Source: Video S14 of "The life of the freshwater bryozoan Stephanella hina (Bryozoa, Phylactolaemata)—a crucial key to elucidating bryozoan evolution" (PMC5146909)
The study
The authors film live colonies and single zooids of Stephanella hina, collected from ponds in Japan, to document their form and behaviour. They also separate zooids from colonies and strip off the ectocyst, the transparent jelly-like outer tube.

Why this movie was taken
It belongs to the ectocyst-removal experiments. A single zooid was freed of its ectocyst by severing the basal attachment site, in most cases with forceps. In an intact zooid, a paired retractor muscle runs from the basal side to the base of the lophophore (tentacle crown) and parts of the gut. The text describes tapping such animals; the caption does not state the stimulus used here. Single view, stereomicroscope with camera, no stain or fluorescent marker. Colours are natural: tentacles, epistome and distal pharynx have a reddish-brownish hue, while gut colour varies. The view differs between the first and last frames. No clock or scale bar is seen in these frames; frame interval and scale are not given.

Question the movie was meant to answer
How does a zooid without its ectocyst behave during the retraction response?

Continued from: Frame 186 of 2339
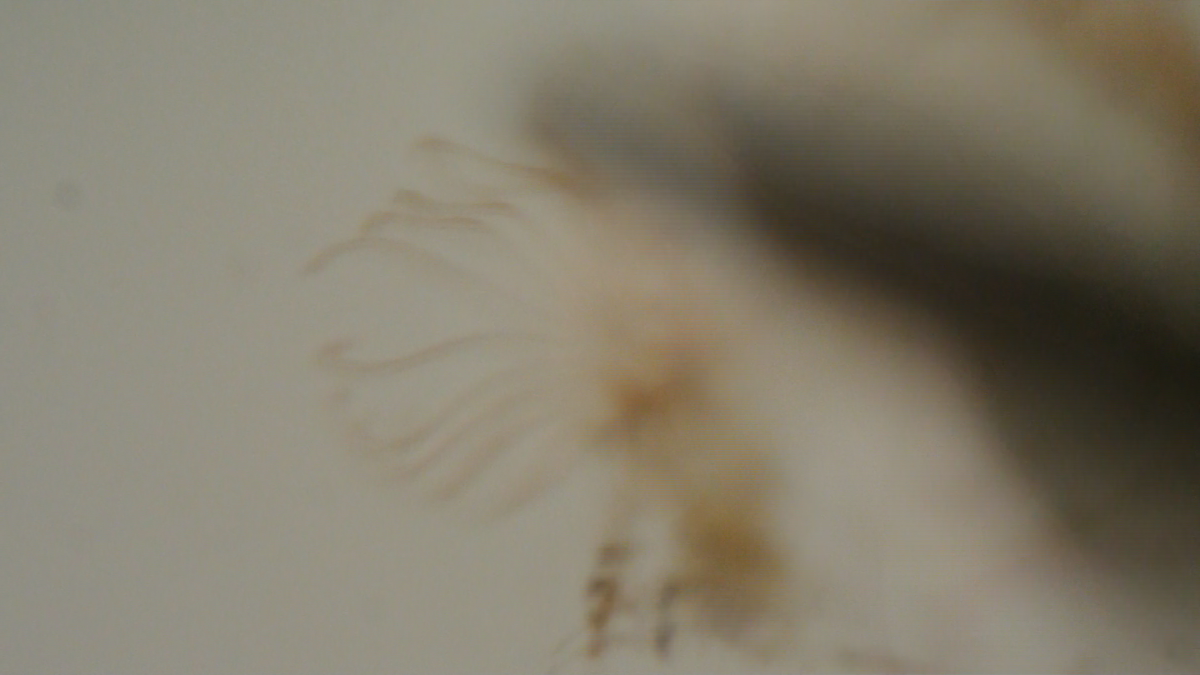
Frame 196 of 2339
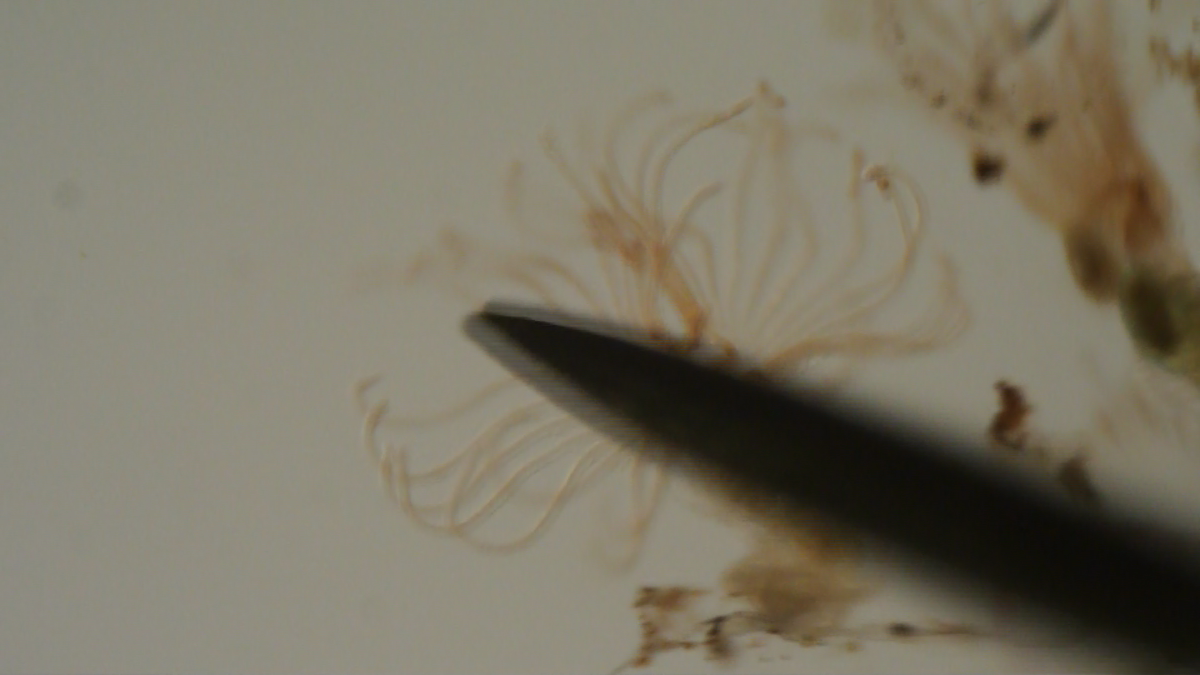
The central zooid stays collapsed under repeated tool contact, and no second retraction shows. When the tool lifts clear enough to expose the body midway through the interval, the gut is still packed into thick folds and the lophophore base still sits close to the basal debris. The retractor muscle has therefore neither visibly shortened the body further nor let it re-extend. By the end the tool hides the gut again, so a late twitch could be missed.

The crown remains an open fan even with the tool lying across it. The tentacles nearest the tool tip swing out of focus while the others keep their curved spread, which suggests local pushing rather than coordinated folding.

The neighbour, hidden before, is still everted, with its tentacle base and dark gut in place. Its small shifts match those of the central zooid and debris, so they, and probably part of the earlier jolt, are shared movement of the preparation rather than muscle action. The disturbance has not triggered its withdrawal.

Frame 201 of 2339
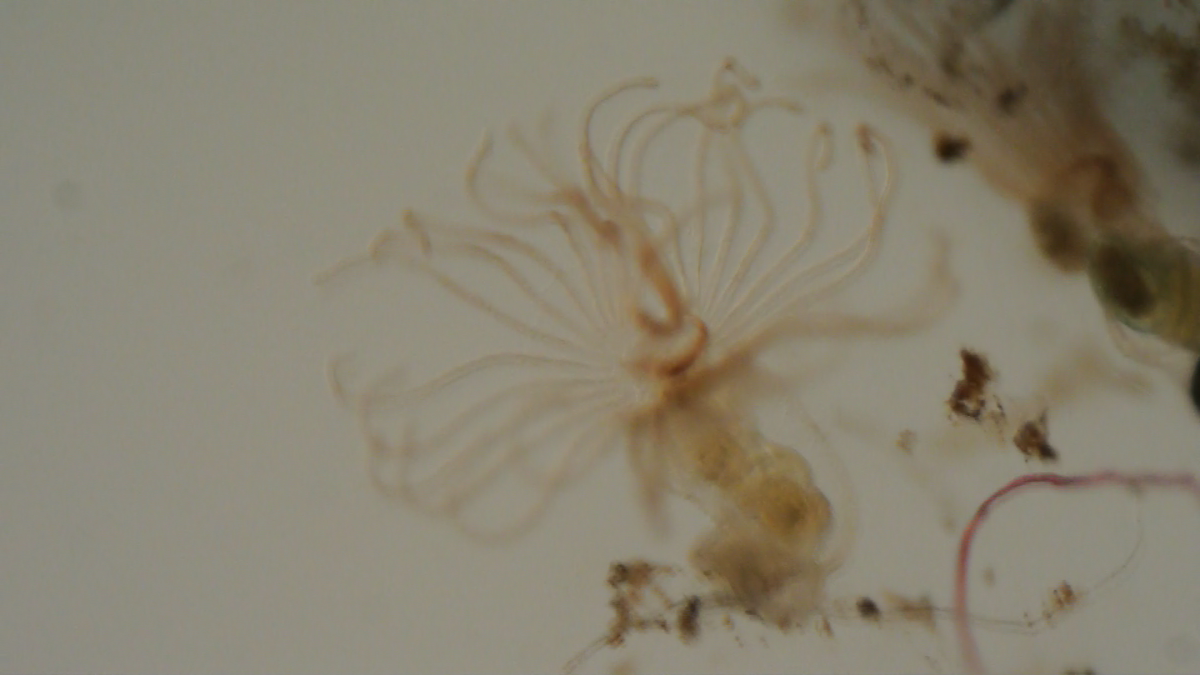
The central zooid comes out of the second disturbance in the same collapsed state, with neither a further retraction nor any re-eversion. With the tool gone, its gut is again visible, packed in thick folds, and the lophophore base sits close to the basal debris while the transparent covering still bulges loosely beside the gut. Any late twitch hidden by the tool therefore left no lasting extra shortening. The retractor may be near its shortest, or the body wall may not yet have rebuilt enough coelomic pressure to push the polypide out; the persistent folds fit both.

The crown stays outside as an open fan. Tentacles that the tool had covered or pushed aside are again spread around the reddish-brown mouth region, probably the epistome and distal pharynx, so they look flexible and undamaged. Passive recoil could account for this.

The neighbour remains everted; its small shift is shared by the central zooid and debris, so it is movement of the preparation.

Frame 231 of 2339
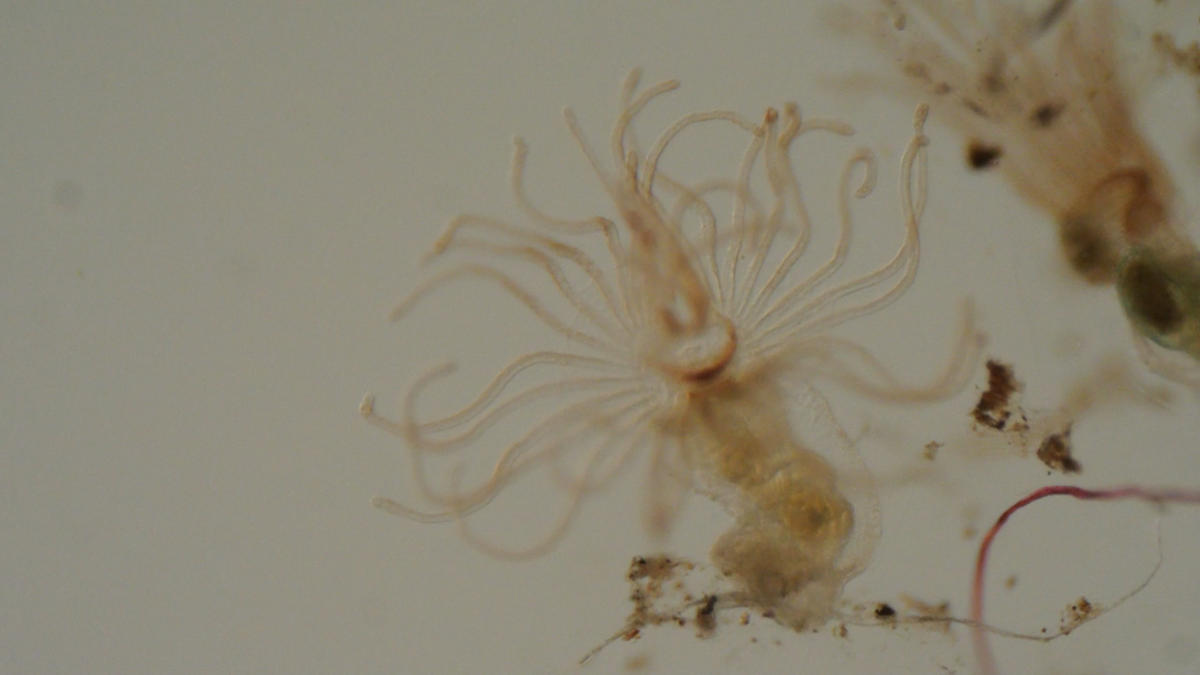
The central zooid stays contracted, with no clear re-eversion, while its exposed crown rearranges. The lophophore base keeps about the same distance from the basal debris, and the gut remains folded beside the loose transparent covering. Residual retractor tension or insufficient coelomic pressure could still hold it short.

The tentacles now move gradually and unevenly. Two crossed tentacles facing the neighbour straighten and reach farther outward, the tangled tips near the top slide over one another but stay together, and several on the far side draw inward. A simple elastic rebound should be fastest just after the tool leaves, so this drawn-out, mixed motion makes local tentacle muscle activity more plausible than my earlier emphasis on recoil. Lingering water flow and a slight tilt of the crown remain possible. The tentacles do not gather into a bundle, so the crown is not being withdrawn.

The neighbour remains everted, and its shift matches that of the debris, again pointing to movement of the preparation.

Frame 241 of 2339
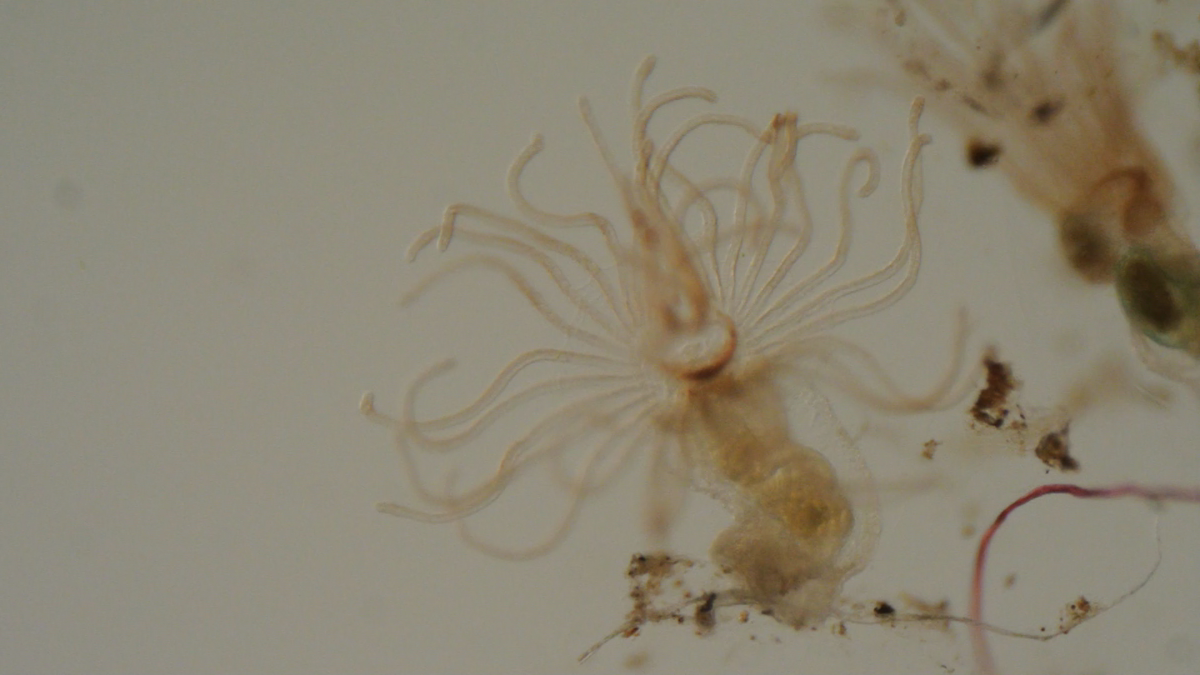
The central zooid remains short and everted, and its crown keeps rearranging without withdrawing. The lophophore base stays at the same distance from the basal debris, so the retractor muscle is neither pulling further nor letting the body lengthen.

Tentacle movement is now regional. Several on the upper side away from the neighbour swing gradually along the crown's rim, and one curls more tightly, while those lower on that side barely move. The fixed mouth region argues against a tilt of the whole crown. Local tentacle muscle activity remains plausible, but adjacent tentacles share a direction, so a weak water current could also carry them.

The folded gut shows a rounder upper bulge and a sharper indentation above it. A slow gut-wall contraction or slight rolling of the fold could cause this; no transport of contents is evident. The neighbour remains everted without visible shortening.

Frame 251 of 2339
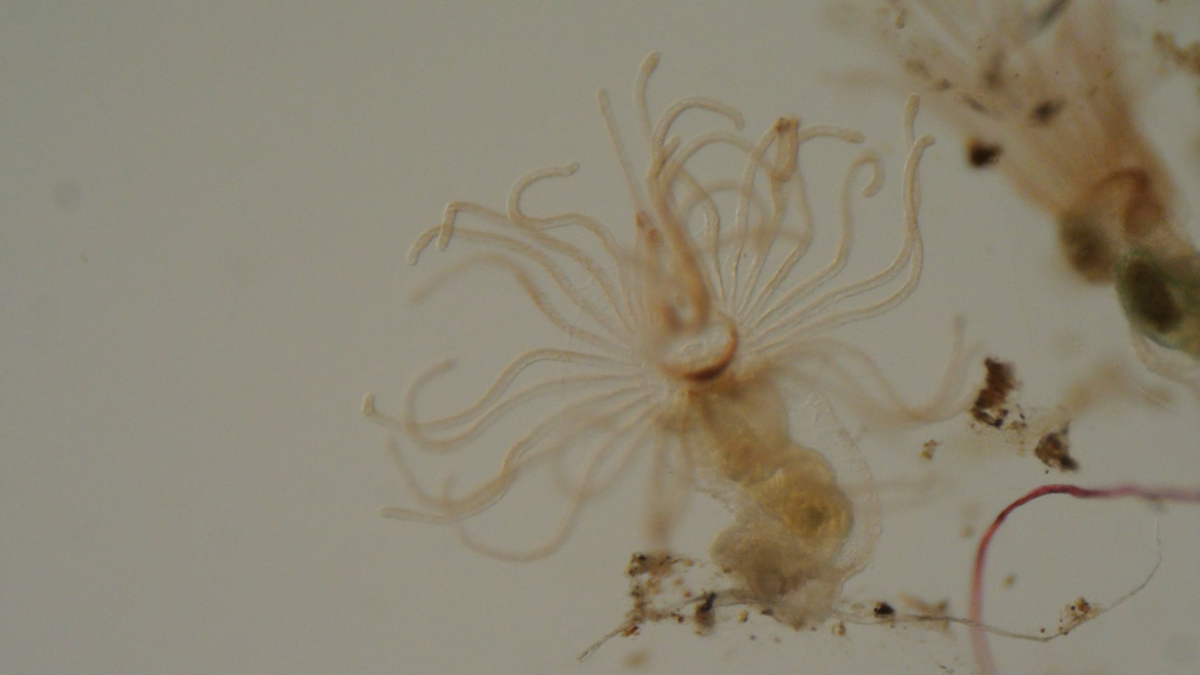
The central zooid's retractor muscle still holds, or at least has not released, the shortened body: the lophophore base and the folded gut keep their positions relative to the basal debris, with no sign of re-eversion. The rounder gut bulge seen earlier persists without travelling, so it gives no evidence of a peristaltic wave.

Activity is again confined to some tentacles. The curled one on the upper side away from the neighbour bends its outer half steadily further over toward the neighbour while its lower shaft moves much less. Its closest neighbours lower on the rim hardly shift, which favours bending by that tentacle's own muscle over a broad current. But several tentacles further up swing the same way, so weak flow could still contribute. A pair of tangled tips remains together, perhaps snagged or stuck.

The exposed crown is therefore still mobile but not bundling for withdrawal, and the neighbour remains everted.

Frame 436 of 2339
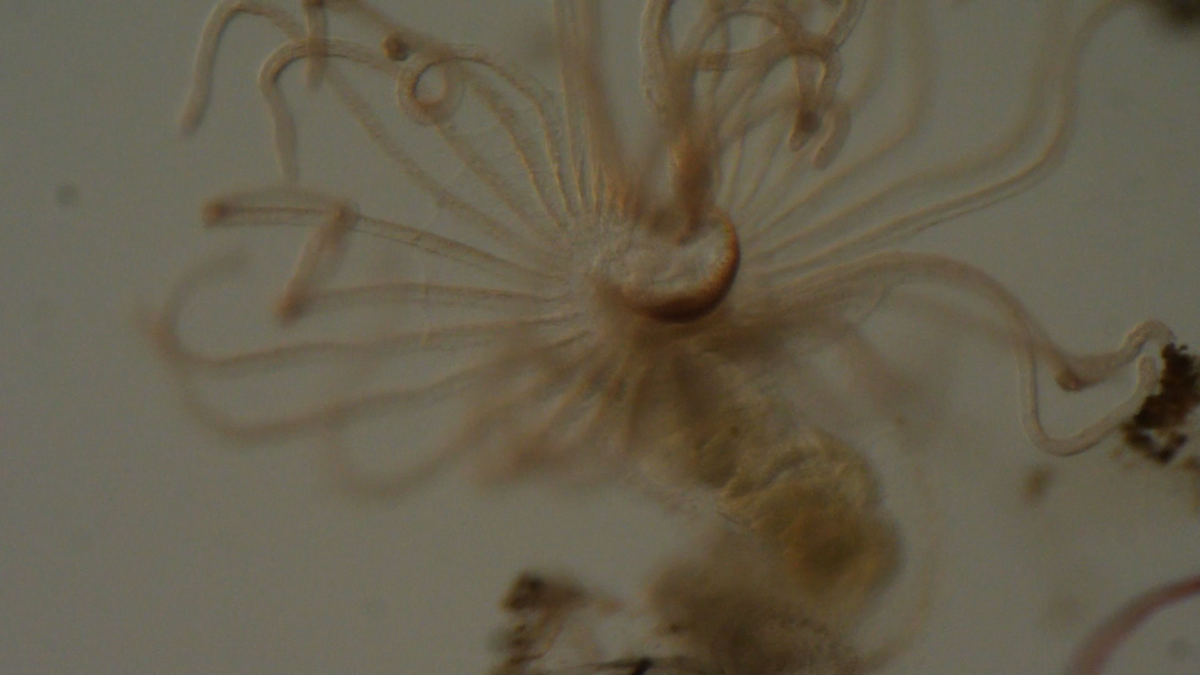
The central zooid has still not re-everted long after the retractor pull. Allowing for the roughly 1.7-fold higher magnification, its lophophore base has not moved away from the gut and basal debris, and the gut keeps its thick folds. Such a lasting collapse makes a brief twitch followed by prompt recovery unlikely. Retractor tension may persist, or the body wall may be unable to rebuild coelomic pressure without the ectocyst. No tool is seen near the animal in this interval, but the preparation is shifted about before the view tightens, which could itself disturb it.

The tentacles have changed more than the body. One on the upper side away from the neighbour now forms a tight loop, while others on that side bend sharply. On the facing side, tentacles reach the debris and kink against it, possibly caught. Looping without an obvious obstacle favours local muscle contraction or tension over simple flow, though snagging remains possible. The crown stays open, so bending does not amount to withdrawal.

The neighbour is still everted until the tighter view hides it, so the shifting did not make it withdraw.

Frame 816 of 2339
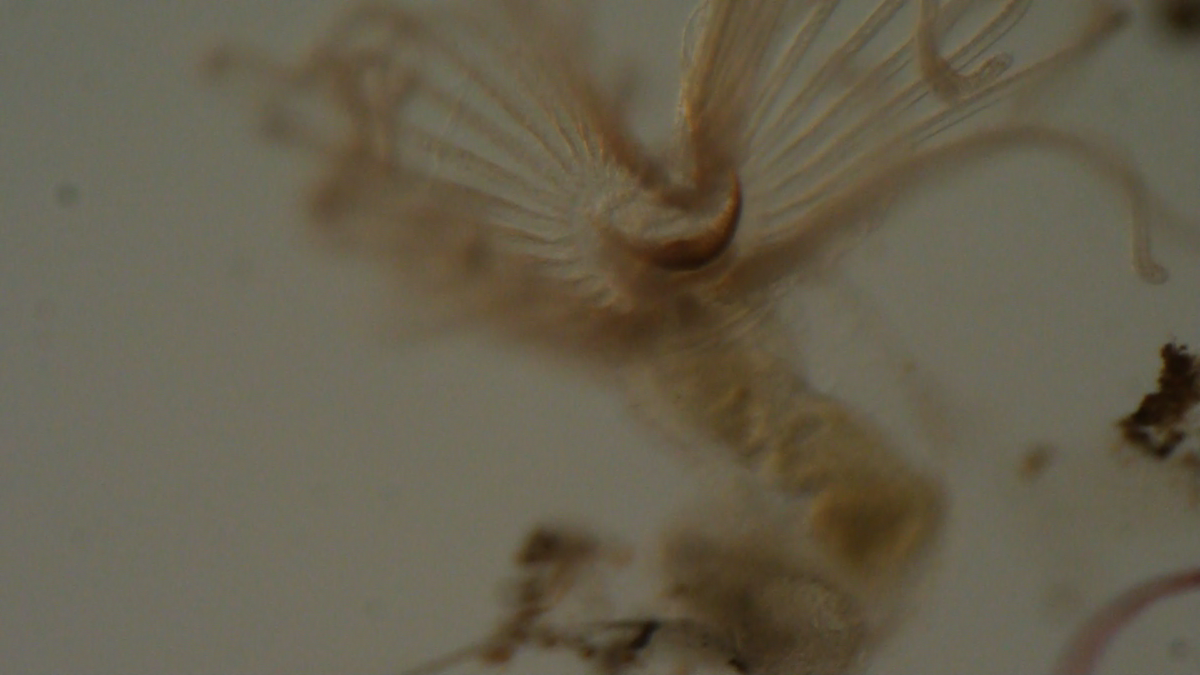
The central zooid has begun a limited recovery: its body has lengthened slightly and its crown is rising back toward a funnel. The mouth region stands roughly a tenth farther from the dark lower gut and has moved away from the basal debris, part of the thick gut fold has opened, and a stretch of neck with fine striations now shows below the crown. Retractor tension has probably eased while body-wall muscle restores some coelomic pressure. This weakens my earlier suggestion that an animal without its ectocyst cannot rebuild pressure, although passive recoil or tilting could contribute.

The tentacles have swung upward from the flat fan. Those touching debris slid along it and came off gradually as the crown rose, without a snap, so that contact did not trap them. The crown remains outside, so this is rearrangement rather than withdrawal.

Late in the interval the gut wall folds in successive places, with a sharper notch forming just above the dark lower part while the crown stays still. This supports gut-wall contraction, probably peristaltic, but net food transport is not clear.

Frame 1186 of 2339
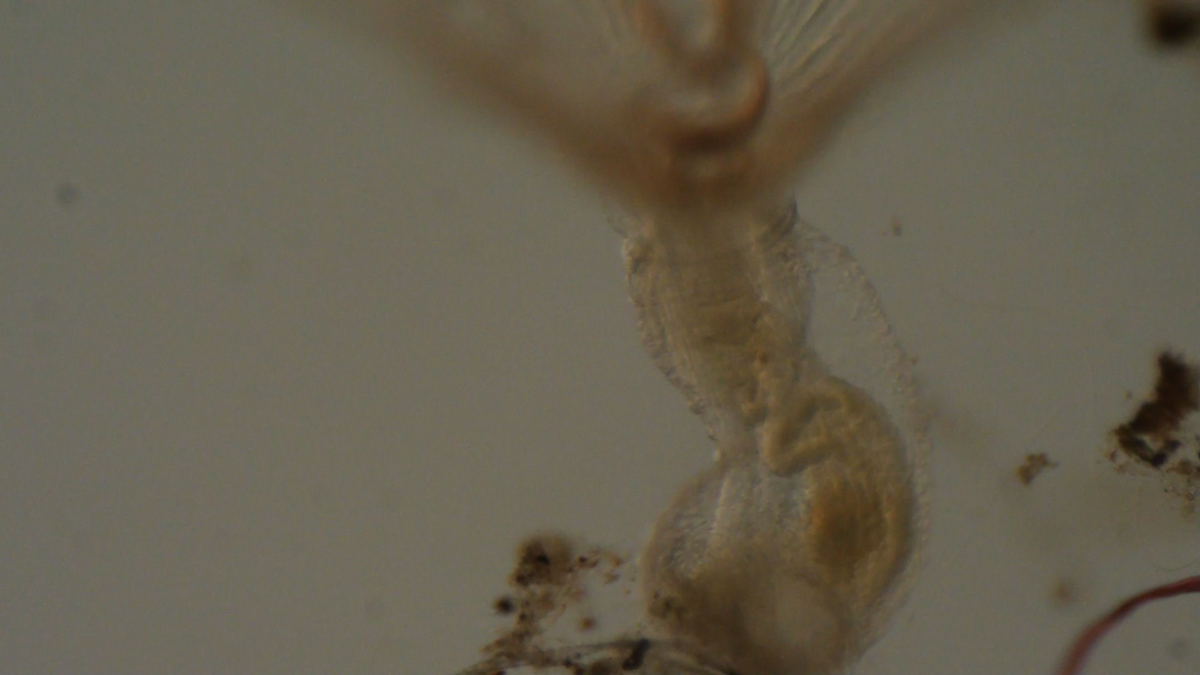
The central zooid has continued its slow re-extension. At unchanged magnification, the mouth region now stands roughly 30% farther from the dark lower gut, and the leaning body has swung upright with its crown raised into a steeper funnel. This further gain favours eased retractor tension and coelomic pressure restored by body-wall muscle over simple tilting, although straightening of the lean adds to the rise. Recovery remains partial: the body is S-shaped, with a sharp fold between upper and lower gut, and it holds this form late in the interval.

Focus now falls on the trunk, showing a thin, granular covering that hugs one side but stands away from the gut on the other. It surrounds a rounded, probably fluid-filled basal chamber. Pale strands running lengthwise there could be retractor fibres, but their attachments cannot be traced. No clear gut wave shows in the latest frames, so peristalsis gains no new support.

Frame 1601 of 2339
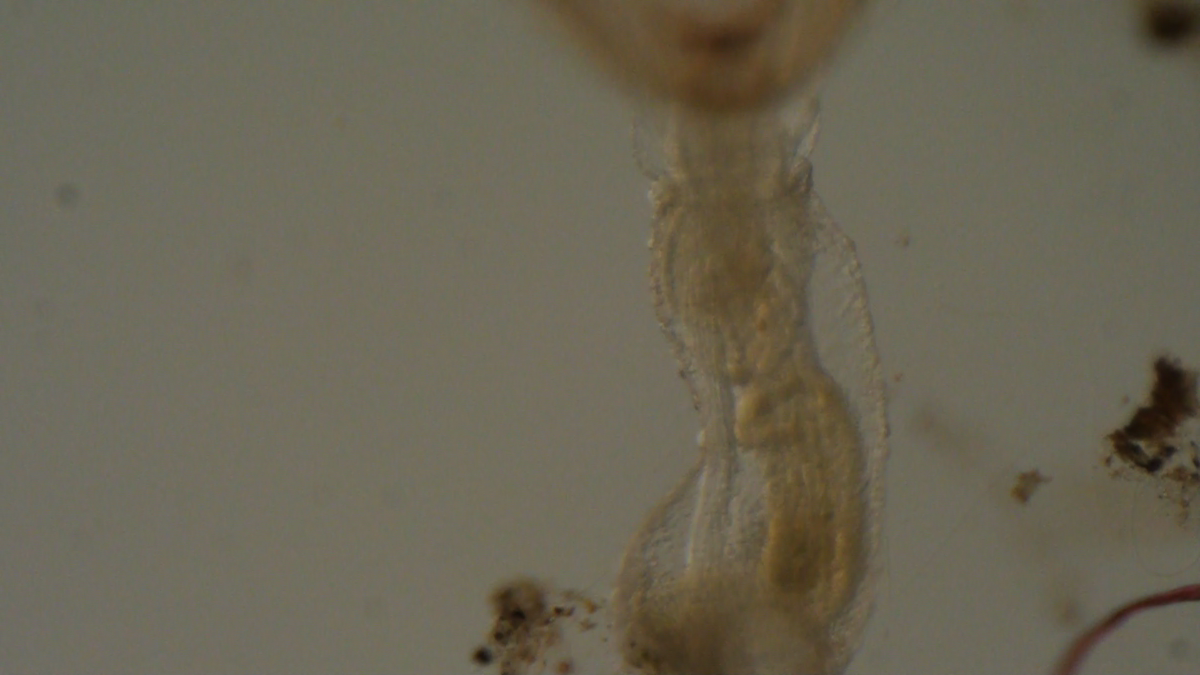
The central zooid has re-extended much further. Setting aside a separate shift of the gut contents, the lophophore base now stands roughly a quarter farther from the lower gut at similar magnification, and the S-bend is straightening. The trunk and its basal chamber look slimmer, and the basal debris has been displaced away from the crown. Lengthening with narrowing fits body-wall muscle squeezing a roughly constant coelomic volume as the retractor relaxes. Straightening and some rotation add to the gain.

More neck also emerges above the wrinkled collar where the trunk covering ends, so the polypide is everting as well as unfolding. The crown base forms a steeper funnel, although the tentacle tips are out of view.

The pale basal strands now run straight and long, as retractor fibres being lengthened would, but their attachments remain unproven.

The gut acts on its own schedule. Around frames 1515-1550 the dark mass in the lower gut moves basally by about 5% of the lophophore-to-gut distance, while the neck and the upper fold hold still, and the gut above it narrows into a tube with lengthwise ridges. Probably the gut wall contracts and pushes food toward the blind end; unfolding of the gut could contribute.

